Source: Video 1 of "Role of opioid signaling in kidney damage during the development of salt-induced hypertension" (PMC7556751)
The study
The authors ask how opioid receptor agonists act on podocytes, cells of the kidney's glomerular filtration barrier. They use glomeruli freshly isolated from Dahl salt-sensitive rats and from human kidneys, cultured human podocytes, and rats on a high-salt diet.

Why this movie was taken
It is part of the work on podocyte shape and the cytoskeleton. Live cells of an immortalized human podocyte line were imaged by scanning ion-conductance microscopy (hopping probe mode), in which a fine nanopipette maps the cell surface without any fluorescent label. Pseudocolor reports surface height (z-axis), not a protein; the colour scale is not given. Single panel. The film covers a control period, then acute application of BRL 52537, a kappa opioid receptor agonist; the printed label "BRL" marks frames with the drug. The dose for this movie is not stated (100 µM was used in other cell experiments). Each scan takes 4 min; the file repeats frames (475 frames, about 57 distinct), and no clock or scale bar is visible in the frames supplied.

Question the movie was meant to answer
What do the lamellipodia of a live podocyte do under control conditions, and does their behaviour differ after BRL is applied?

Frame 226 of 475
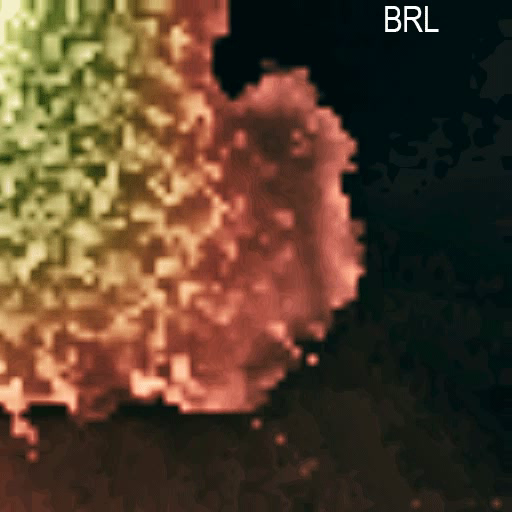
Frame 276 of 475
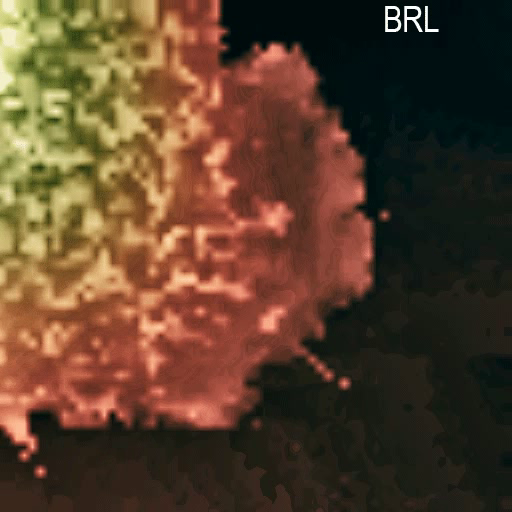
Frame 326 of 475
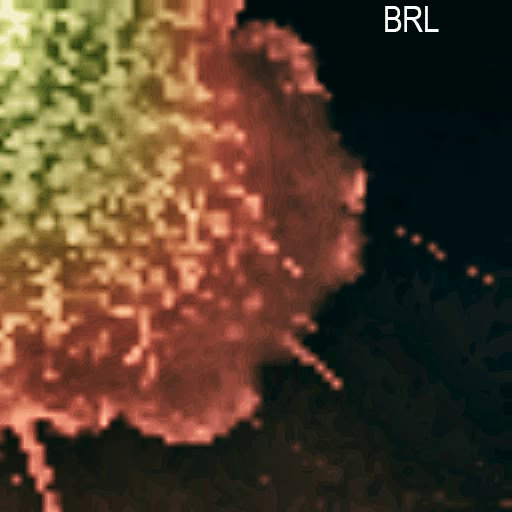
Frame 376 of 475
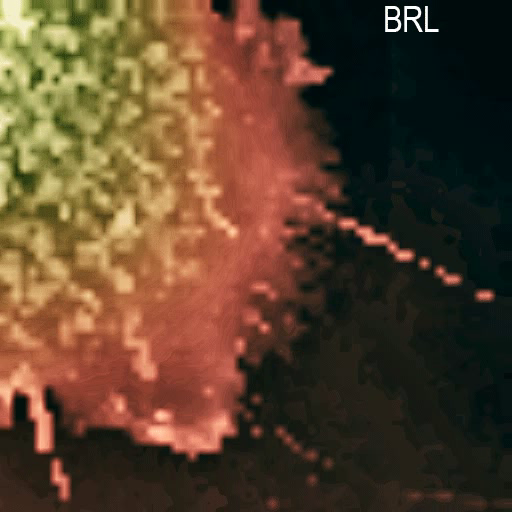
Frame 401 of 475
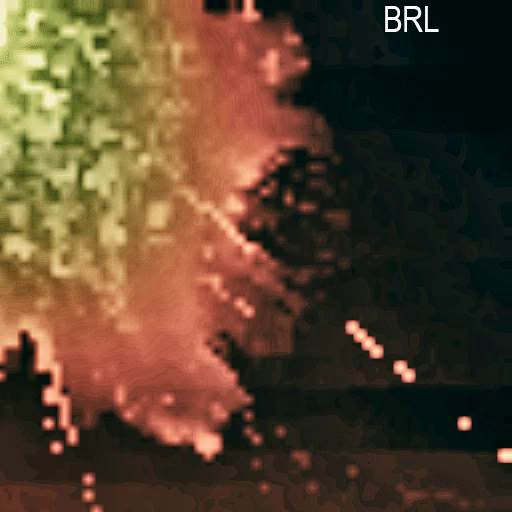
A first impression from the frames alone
Delayed, accelerating withdrawal ending in loss of the cell body from view. Seen: the podocyte keeps spreading after BRL appears, stalls, then frays (376), forms a deep bay (401), becomes a fan of fingers (426) and leaves the field (451). By my earlier estimates the last four steps lost about 5, 6, 8 and 30% of the field, against no more than about 3% in any control step. Inference: losses that grow step by step suggest positive feedback, with each released adhesion loading its neighbours, rather than a constant retraction rate set at drug arrival. A slow kappa receptor, calcium and RhoA route could trigger it. So could cumulative probe stress, solution exchange or toxicity at high dose.

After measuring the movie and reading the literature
Podocyte edge stalls, then withdraws under opioid drug
In one filmed kidney podocyte fragment, the edge kept spreading after an opioid-receptor drug was labelled, stalled, then pulled back in growing steps until little was left in view; the paper already reports the retraction and plots the delay, and why the losses grew cannot be decided from this film.

What cannot be decided comes first. The idea that growing losses reflect positive feedback needs adhesion or force measurements, more cells, a vehicle SICM series and an antagonist; none exists here. The measurements that bear on it are mixed.

The observation itself holds in the one fragment filmed. The file contains 19 scans. Area rose from 38.0% of the field to 48.6% at the first labelled scan and 52.3% at scan 15, then fell to 48.6, 44.1, 35.6 and 7.2%. Gross losses of 5.1, 6.0, 8.9 and 28.5% exceed every control step (0.7-1.9%). Landmarks on the glass stayed within a pixel between the last two scans; earlier registration was inconclusive. The field is about 19 um wide and two ridges remain, so this is a lobe leaving the view, not proven loss of a cell.

A constant rate fits these scans poorly, but four steps carry the result, the last dominates, and at the strictest threshold the first of them is not a loss. The paper's mean curve, from at least three cells, falls in nearly equal steps and levels off, although averaging could hide acceleration. Feedback between adhesion loss and contraction is already described in HeLa cells (PMC10165398).

The paper's two calcium movies speak to the trigger. In the one dish with calcium, unprobed podocytes open gaps and leave fringes within about a minute of the calcium rise; by frame 61, 40 of 64 image tiles had opened, against 4 of 64 in the one calcium-free dish. This is one dish against one, tiles are not cells, and dye dimming adds to the count. It suggests that a probe is not needed and that calcium entry is the likeliest trigger; toxicity is not excluded. It does not explain why this fragment waited 20-24 minutes, nor does shrinkage there accelerate.

The source paper reports the retraction, plots the delay in Fig 4D, and its review reply says the process left the field, answering a reviewer who thought the cell 'just crawled away'. What remains new is only the growth of the losses in this fragment. Two cautions: Fig 4C's 'Control' panel looks the same as scan 10, which the movie labels BRL, so onset is uncertain by at least a scan; and the last scan, at 0.15 of scan 10, seems absent from Fig 4D (inference). Overall, a true and mostly reported observation with an undecided mechanism.

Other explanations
These overlap and do not sum to 100%.
1. Positive feedback by load transfer between adhesions (first reader) as cause of the growing losses: about 20%. For: non-linear loss in 1 of 1 fragment. Against: four steps, dominated by the last; Fig 4D's mean (n at least 3 cells) falls in about equal steps, 0.06, 0.06, 0.05, 0.07, then levels off (averaging different onsets could hide acceleration); dish shrinkage slows with time. Growing contraction, drug build-up or one late release would look alike.
2. Calcium overload, toxicity or death: about 25%. For: very large calcium rise, rounding, a blebbing small cell, EC50 162 uM. Not excluded: no viability dye.
3. Probe stress, solution exchange or spontaneous withdrawal alone: about 15%. For: no SICM vehicle series; Reviewer 1 wrote the cell 'just crawled away'. Against: an unprobed dish also retracts (1 of 1 with calcium); Fig 4D's cells turn after drug; spreading control for 70 min in the text of PMC8122765 (number of cells not seen).
4. Drift or display scaling: under 3% for the last step, not excluded as a contribution to earlier steps. Height colours were not used because scaling per scan is unknown.

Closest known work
Nearest: PMC7556751 (source, opened). Same movie; retraction reported, delay plotted, full withdrawal stated in the review reply. Left as new: only the step-by-step growth of the losses in this one fragment.
PMC10165398 (opened): detaching HeLa cells; partial adhesion loss drives ROCK-dependent contraction and further adhesion loss, with retraction fibres, called positive feedback. So the mechanism proposed is a known one; cell and trigger differ.
PMC8122765 (opened, text only): same group, podocyte SICM, area rises in control and falls after cytochalasin D.
PMC12448382 (opened): commentary on later BRL work and this paper; no edge kinetics.
PMC5069688 (search abstract only): short calcium peaks in podocytes; title says no change in filtration.

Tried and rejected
Drift for the last step (rejected; earlier steps inconclusive). Threshold choice (order survives 70-100, fails for one step at 120). Edge distance along rays: uneven, some rays do not accelerate before the last step. Height or volume from colour: not used. Fluorescent area as cell area: confounded by dye brightness; a check tested this and only about a third of newly dark area had been bright. Counting single cells in the Fluo-4 dishes: borders overlap, so tiles were counted instead. Literature searches gave no separate report of accelerating podocyte withdrawal under a kappa agonist; the searches cover titles and abstracts only.

